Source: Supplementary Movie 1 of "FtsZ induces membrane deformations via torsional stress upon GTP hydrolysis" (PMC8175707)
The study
The authors reconstitute the bacterial cell division protein FtsZ, a GTPase that forms filaments, on artificial lipid membranes of different shapes, and test how it organises on them and whether it acts mechanically on them.

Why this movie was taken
It looks at FtsZ on a conical membrane surface. There are no cells. Inward cones moulded in PDMS (a silicone polymer) were coated with a supported lipid bilayer, and polymerisation of purified FtsZ-YFP-mts was triggered. This is E. coli FtsZ fused to yellow fluorescent protein and a membrane targeting sequence, so it binds the membrane by itself. Green is FtsZ-YFP-mts fluorescence; the lipid is not shown. The imaging plane was chosen to cut the cones where they are about 1-2 µm across. The field shows a 3 by 3 array of green signals, presumably nine cones seen in cross-section, though the paper does not describe the movie's layout. Frame interval, total duration and scale are not given, and no clock or scale bar is visible.

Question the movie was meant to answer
How is FtsZ arranged on the cone-shaped membrane, and does that arrangement change over time?

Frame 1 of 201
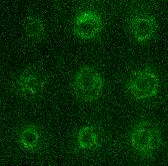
FtsZ, the bacterial tubulin homologue that builds the division ring, has already bound the bilayer lining most of these cones. Its subunits bind GTP and join head to tail into filaments, and hydrolysis then promotes subunit loss. Filaments can therefore treadmill, gaining subunits at one end and losing them at the other while each subunit stays roughly in place. In the cell FtsA and ZipA anchor it, but here the fused targeting sequence does that job, so any organisation comes from FtsZ, its nucleotide and the membrane shape. On flat bilayers this construct is known to form swirling, micrometre-sized rings; the experiment asks what it does when the membrane itself curves around it at a similar scale.

FtsZ now outlines several cones as annuli with darker lumens, clearest in the bottom-left and top-middle cones, while the top-left cone carries little signal. Coverage is uneven around the wall: the top-middle cone is richest along one arc, and the middle-right cone has a dense patch, probably bundled or locally crowded filaments. An annulus alone does not prove circumferential filaments, since any protein coating a cone wall would give one in cross-section. Whether these dense stretches move around the wall, as treadmilling would predict, cannot be judged from one frame.

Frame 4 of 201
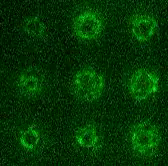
FtsZ is probably still loading onto the cone walls, with new filaments binding through the targeting sequence and existing ones lengthening or bundling. Above the rising background, the protein increases in eight of the nine cones, by roughly a tenth in the top-middle cone and by more than 40% in the two lower right-hand cones. The bottom-right and middle-left cones also have clearer lumens. The top-left cone is the exception: its faint annulus can now be made out, but it holds hardly more protein than before. A small focus shift could sharpen rings, yet it would not easily add signal, so recruitment is the likelier reading.

The coat is also rearranging within cones. The top-middle cone becomes more even, while the middle-right cone keeps its dense patches on the same side. Filament turnover, lateral bundling or treadmilling could each do this. The interval is too short to follow any dense stretch around the circumference, so directional rotation is not yet shown.

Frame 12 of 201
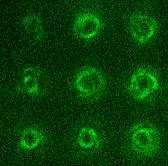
FtsZ is condensing from a diffuse coat into narrower bands that follow the wall's curvature, while more protein still binds most cones. The central cone goes from nearly filled to a clear annulus, denser on its left, and the bottom-right cone gains a bright inner ring within a fainter halo. Because the wall slopes, the ring and halo probably lie at different depths, as stacked hoops or turns of an inclined filament would; a flat section cannot separate these. Lateral association of filaments, with turnover removing stray ones, could produce the sharpening.

In the middle-right cone, the dense patch climbs the right wall and stretches into an upper-right arc, a counterclockwise shift of roughly 60° as the field is viewed. Its progress is gradual, which suits treadmilling of a bundle that gains subunits ahead and loses them behind. A second dense stretch appears at the bottom without a visible path from the first, so local assembly also contributes.

The top-left cone stays sparse and its faint annulus becomes patchy, so little is loading there.

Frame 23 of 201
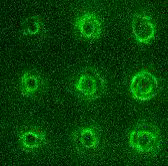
FtsZ density is now travelling around the walls while single bands reorganise into nested or spiral-like ones. In the middle-right cone, the upper-right arc passes over the top to the left wall, so with its earlier climb it has covered about half the circumference. In the bottom-right cone, density likewise moves from the top through the upper left toward the lower left. Both run counterclockwise as viewed, as treadmilling bundles of like polarity would, since each subunit can stay put while growth and loss move the bundle.

In the central cone, the annulus opens on its right, its lower end curls inward, and a smaller ring forms with only a faint outer arc opposite. In the middle-right cone, a strand separates at the bottom and hooks inward. On a sloping wall an inner strand probably sits at a narrower level, so these shapes fit a bundle winding obliquely, though loss and fresh assembly at another level could look alike. The central ring shrinks while its right-hand neighbour keeps its diameter, which argues against a focus shift.

The top-left cone gains a compact arc, so its wall can support assembly after all.

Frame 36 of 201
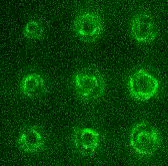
FtsZ keeps remodelling, and the nested state proves reversible. In the middle-right cone, the inner strand still runs off the outer band in a spiral-like path, then thins until a single thick ring remains at much the same outer diameter. The bottom-right cone does the opposite: its diffuse outer halo resolves into a distinct, incomplete band around a smaller inner ring. Filaments are probably being lost at one depth and assembled or bundled at another, with GTP hydrolysis keeping the polymer exchangeable.

The central ring closes, then breaks into patches, while the top-right cone loses much of its right-hand arc. Since the middle-right ring brightens meanwhile, bleaching or a uniform focus shift cannot explain everything.

In the top-left cone, the dense arc sweeps from the right wall over the top to the left, about 130° in 13 frames. In the top-middle cone, density from the bottom begins to climb the lower right. Both shifts are counterclockwise, like those seen before, and suit treadmilling around the circumference. A bright stretch lingers atop the bottom-middle ring without comparable travel, so rotation is not uniform between cones.

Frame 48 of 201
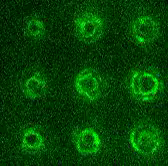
FtsZ density is circulating in several cones at once. In the bottom-left ring, a dense patch passes from the left wall through the bottom toward the right as the ring closes, and in the top-middle cone density climbs from the lower right along the right wall toward the upper right. Both continue the counterclockwise sense seen earlier. In the bottom-middle cone, the stretch that had lingered on top now goes the other way: it extends to the upper right and settles along the right wall as the top thins, a clockwise quarter-turn. Treadmilling, with growth ahead and loss behind, would explain all three. Opposite filament polarity could set the opposite direction, though density also rises from the lower right there, so staggered assembly could mimic the turn.

The middle-right cone returns from a single thick ring to a nested state: an outer strand peels away at upper left, leaving a sharp inner ring with separate outer arcs at left and below. The central cone's patches join into a ring that opens and then carries an extra upper strand. One bundle probably splits or winds obliquely along the slope.

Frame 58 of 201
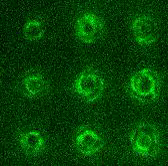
FtsZ keeps circulating, mostly in one sense. In the top-right cone, the dense patch on the lower wall stretches into an arc that reaches the lower right, counterclockwise, while part of it stays bright at its original site. Treadmilling of a bundle out of a favoured assembly site would fit this. In the top-middle cone, the upper-right density moves onto the top in the same sense. The bottom-middle ring splits into top and bottom arcs; the upper one becomes densest and extends down the upper left, so this cone no longer continues its earlier clockwise quarter-turn. Direction can therefore differ within one cone over time, perhaps because bundles of opposite polarity take turns dominating.

Nested bands keep exchanging. In the bottom-right cone, a small inner ring emerges and joins the outer left arc in a spiral-like path; the outer arc then dims as density passes along the inner band to the lower left and bottom, probably by growth along the winding bundle. The middle-right strands merge into a thick ring, which loosens again with a tail at lower right, suggesting reversible bundling.

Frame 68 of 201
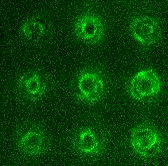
FtsZ density sweeps onward around several walls while the bands holding it change level. In the top-middle cone, the dense patch on top moves down the left side, and in the bottom-right cone density passes from the bottom to the right wall. Both are counterclockwise, and two neighbouring cones moving alike at different phases is what independent treadmilling bundles of similar polarity would do.

Bands also sit at narrower or wider levels in different cones. The middle-left and bottom-middle cones end with compact rings, the first with fainter material outside it, whereas the bottom-left ring widens and fades. These opposite changes argue against a common focus shift. Because the bilayer lies on PDMS, a smaller ring probably marks filaments deeper in the cone rather than a constricted membrane, though the lipid is not shown.

In the top-right cone, the arc at the lower right shortens while the lower-left site stays bright and ends as a streak along that wall. Assembly there is probably sustained while moving filaments leave or disappear. The middle-right cone again separates into an inner ring and outer arcs, then regains a broad outer band, consistent with reversible bundling or obliquely wound filaments.

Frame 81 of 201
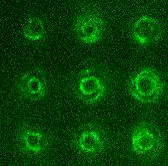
FtsZ now completes the first lap that can be followed. In the top-middle cone, density that left the bottom wall near frame 29 climbed the right side by frame 41, crossed the top near frame 61, and now comes down the left to the bottom by about frame 77. One counterclockwise circuit thus takes about 50 frames, or 7° per frame on average. The arc changes in brightness and width on the way, as a treadmilling bundle exchanging subunits should. On flat bilayers this construct also rotates, and a variant with reduced GTPase activity forms static rings [PMC5979038], so GTP hydrolysis probably drives the motion here.

FtsZ also forms a clear spiral-like path in the central cone: an outer strand reappears at the lower right and meets the inner ring on its right side. A bundle winding obliquely up the slope would look like this, although two touching hoops would too. The middle-right cone again passes from a thick ring to an inner ring with outer arcs.

Compact rings prove replaceable: the middle-left ring breaks into patches and re-forms, and the bottom-left cone's wide, faint ring gives way to an open C and then a smaller closed ring.

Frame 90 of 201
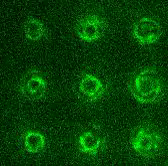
FtsZ is spreading some dense patches into even rings while opening other rings into spiral-like paths. In the bottom-left cone, the open C gathers a bright patch along its bottom, which then fades as a sharp, closed ring forms. Redistribution by turnover probably contributes, because the wall's gaps fill as the patch disappears. The top-left cone's bottom arc likewise gives way to a faint, even annulus.

In the middle-right cone, the inner ring opens into a hook beside a long outer arm, then a broad outer band encloses only an inner left strand and diffuse signal. An obliquely wound bundle loosening toward a wider level fits this; loss of one hoop and growth of another also would. The central cone's outer lower-right strand instead draws close to its ring.

The top-right cone's density passes from the lower left through the bottom toward the lower right, again suiting treadmilling, but it still makes no full circuit.

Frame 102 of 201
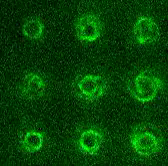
FtsZ keeps switching between closed rings and spiral-like bands, and these arrangements last for different times in neighbouring cones. In the central cone, the outer strand that had drawn close peels away again at the lower right, meets the ring on its right side, and later spans much of the right wall. Its return in the same sector suggests a bundle winding obliquely up the slope, though a second hoop could reoccupy that site.

The bottom-right cone goes from a diffuse, left-heavy coat through an inward-curling C to a closed ring within a fainter halo. Filaments have probably bundled while turnover removed strays. The middle-left compact ring meanwhile fades to an arch open below, while the bottom-left ring stays closed. Such opposite outcomes point to local turnover rather than bleaching alone.

In the top-right cone, the density moving toward the lower right carries on up the right wall and dims, while a patch on the lower left stays bright. That patch returns to the same site again and again, so it probably marks a favoured place for assembly or binding, with a weaker treadmilling arc moving away from it.

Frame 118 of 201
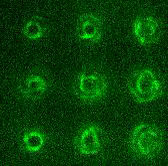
FtsZ is lengthening outer strands around the walls, making the spiral-like arrangement clearer. In the middle-right cone, curved arms wrap the inner ring like a pinwheel, then draw together before an oval inner ring separates from a long lower arc. In the central cone, the outer right-hand arc extends along the bottom toward the left, almost enclosing the inner ring, then blurs into a broader coat. Growth of an obliquely wound bundle fits this, though staggered assembly of a second hoop remains possible.

In the top-right cone, density crosses the top and reaches the left wall, so the counterclockwise sweep that left the bottom has now covered most of a circuit. The bottom-right cone differs: its dense left side shifts clockwise to the upper left amid faint nested bands. Bundles of opposite polarity could coexist on these walls.

The bottom-middle ring opens with a tail at upper right, then becomes teardrop-shaped. Straighter bundles crossing several depths could produce that outline; without a lipid signal, it does not show that the membrane deformed. The bottom-left ring stays closed.

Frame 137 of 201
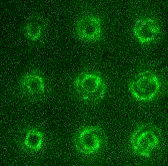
FtsZ is consolidating onto one level in some cones while winding into nested paths in others. In the middle-right cone, the inner ring blurs as the lower arc strengthens and closes into a thick outer ring, densest along its bottom, with only diffuse protein inside. Loss of deeper filaments with growth or bundling nearer the opening fits this, as does an oblique bundle settling onto one level.

The bottom-right cone goes the other way: faint bands sharpen into an inner ring, blur, then form a hooked inner band beside an outer left arc that ends at the bottom. Meanwhile its density passes from the upper left over the top to the right, continuing clockwise through about half the circumference since frame 108. In the bottom-left ring, density instead moves counterclockwise from the bottom to the right wall although the ring stays closed, so a ring that looks stable is still turning over. Opposite polarity of the dominant bundles could explain the two directions.

The bottom-middle teardrop becomes an open, winding strand, breaks into patches and re-forms as a round ring, supporting filament rearrangement over lasting membrane deformation. The top-left ring thins to a faint U, with brief patches on the way.

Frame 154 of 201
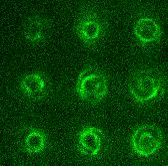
FtsZ is winding outward in the bottom-right cone while losing much of its ring in the cone above. In the bottom-right cone, the hooked inner band blurs, density gathers at the lower left, and a clear spiral-like path appears late, its outer left arm curving beneath an inner hook. The outer arm then nearly closes as the inner strand dims. Growth of an oblique bundle toward the opening, with loss deeper down, would explain this, as would a separate outer hoop assembling. The middle-right thick ring breaks into right and bottom patches that join into one lower-right arc, leaving diffuse protein elsewhere, probably filaments that have disassembled or unbundled.

In the central cone, density moves counterclockwise from the top to the left, and the paired strands now lie at the upper left, so the lower-right sector I noted earlier is not a fixed site for the outer strand. This relocation suits treadmilling in the sense most common across these cones, although the arc weakens midway, so its path is not unbroken.

The top-middle coat condenses into a compact ring only at the end, while the bottom-left ring remains closed.

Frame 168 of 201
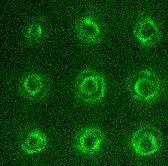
FtsZ has now carried the long-stable bottom-left cone into a nested state. Its closed ring thickens at the upper right, then a separate lower strand appears, leaving a small inner ring that meets an outer arc below. Since density had been circulating within that closed ring, its stable outline hid an active polymer; turnover and bundling could open it without any membrane change.

In the middle-right cone, the lower-right arc climbs to the right wall while a fainter arc forms over the top. That upper arc then passes to the upper left and becomes the dense left side of a smaller ring. The motion is counterclockwise throughout, about 8-9° per frame, and fits treadmilling of bundles that also settle at a narrower level, probably deeper down the slope. Separate arcs following one another would look much the same as one bundle here.

In the central cone, the paired strands move from the upper left to the right wall, the sector they occupied earlier, although a brief tangle of crossing strands hides the route. The top-right ring narrows only late, while the bottom-right spiral-like layout persists.

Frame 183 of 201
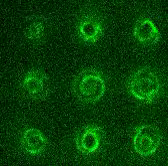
FtsZ is unwinding its nested bands onto one wider level in the central cone, where the spiral-like path first becomes especially clear: the inner ring's top runs continuously into the outer right arm. The inner strand then fades and leaves one broad ring. Loss of the deeper end of an oblique bundle while the outer part persists fits this better than two unconnected hoops, though the flat section still cannot prove it. The bottom-left cone likewise trades its small inner ring for a wider, fainter one, showing that its nested state was brief.

In the middle-right cone, density continues counterclockwise from the left wall through the lower left to the bottom and then the lower right, while a second patch gathers at the lower left behind it. This carries on the movement of the previous interval at a similar rate, so sustained treadmilling fits well, with local assembly supplying the next arc.

FtsZ condenses into compact rings in the top-middle and bottom-middle cones, the latter becoming oval. The top-left arc dissolves into diffuse signal, probably through net disassembly. The top-right cone keeps a dense right-hand arc that creeps slowly down its wall, clockwise.

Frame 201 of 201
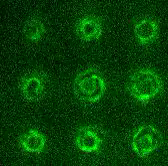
FtsZ is still remodelling as the movie ends, so it has settled into no fixed ring. In the central cone, the broad ring gains an outer upper-left strand, and by the end the bright right arm starts inside that strand, sweeps down the wall and appears to join it around the left. This overlap strongly suggests one turn of an oblique bundle winding along the slope, though a flat section cannot exclude touching hoops. The bottom-right cone blurs, then regains an inner hook beside an outer arc.

In the middle-right cone, inner strands give way to a broad outer ring whose density shifts from lower left to bottom and condenses there, again counterclockwise. Over the whole movie that sense predominates, with shorter clockwise spells, and at least one circuit could be followed. Treadmilling of bundles that mostly share one polarity would account for this.

The bottom-left ring contracts and brightens, the middle-left ring dissolves into diffuse signal before an arch re-forms, and the bottom-middle oval widens. Such late reassembly implies that polymerisation is still active, probably sustained by remaining GTP. Together, the cones support dynamic, curvature-following bundles, but show no membrane deformation.

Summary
FtsZ-YFP-mts binds the bilayer through its own targeting sequence, and its GTP-driven filaments keep exchanging subunits. No clock is shown, so times are frame numbers. At frame 1 the protein forms grainy, uneven annuli on most cone walls, with little in the top-left cone, and most cones gain protein until about frame 12. By frames 12-36 it has probably bundled into sharper bands that follow the wall, some nested: the bottom-right cone holds a small ring inside an outer band at frame 36.

From early on, dense stretches travel around the walls, mostly counterclockwise as viewed. Cones also switch out of step between single rings, open arcs, nested bands and spiral-like paths, with diffuse phases between. The central cone has an outer strand joining its ring at frame 81, and an overlapping spiral-like path at frame 201. The bottom-left ring stays closed for long stretches, then opens near frame 168. Bands are still moving and rearranging at the end, so polymerisation probably remains active.

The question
Largely answered. FtsZ lies in curved bands along the cone wall, as rings, arcs and nested or spiral-like strands (frames 36, 81, 137, 201). The spiral-like paths fit bundles winding obliquely down the slope, but a flat section cannot exclude stacked or touching hoops. The arrangement clearly changes, and much of the change is rotation: density moves at roughly 5-9° per frame in most cones. In the top-middle cone one circuit can be followed from frame 29 to 77, and the middle-right cone shows a sustained sweep at 157-181. Counterclockwise motion is about four times as frequent as clockwise where a direction is clear; in the remaining third of cases it is not. Treadmilling would explain this, but without single subunits it is inferred, and without a frame interval or scale there is no absolute speed. Membrane deformation is not shown, because the lipid is not imaged.

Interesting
First, rotation has a preferred sense but not a fixed one: the bottom-right cone turns counterclockwise early and clockwise at about frames 108-136. On flat bilayers this construct rotates consistently clockwise [PMC5979038], but the viewing side here is unknown, so the senses cannot be compared. Mixed bundle polarity could explain the exceptions. I am confident of the preference, less of each reversal. Imaging flat and conical membrane in one field, with single-subunit tracking and a GTPase-impaired mutant, would test it.

Second, band diameter switches reversibly between narrower and wider levels, in opposite directions in neighbouring cones. Filaments may lack one strongly preferred curvature here, or bundles may migrate along the slope. I am moderately sure the level changes, since a common focus shift fits poorly. Fast z-stacks would separate migration from reassembly.

Third, some sites stay special. The top-right cone keeps a bright stretch at one place low on its wall in about four-fifths of frames while fainter arcs move past, and the top-left cone stays sparse. Local bilayer quality or cone shape could cause both. I am confident of the difference, not the cause; imaging lipid and cone shape, with FRAP in each cone, would help.

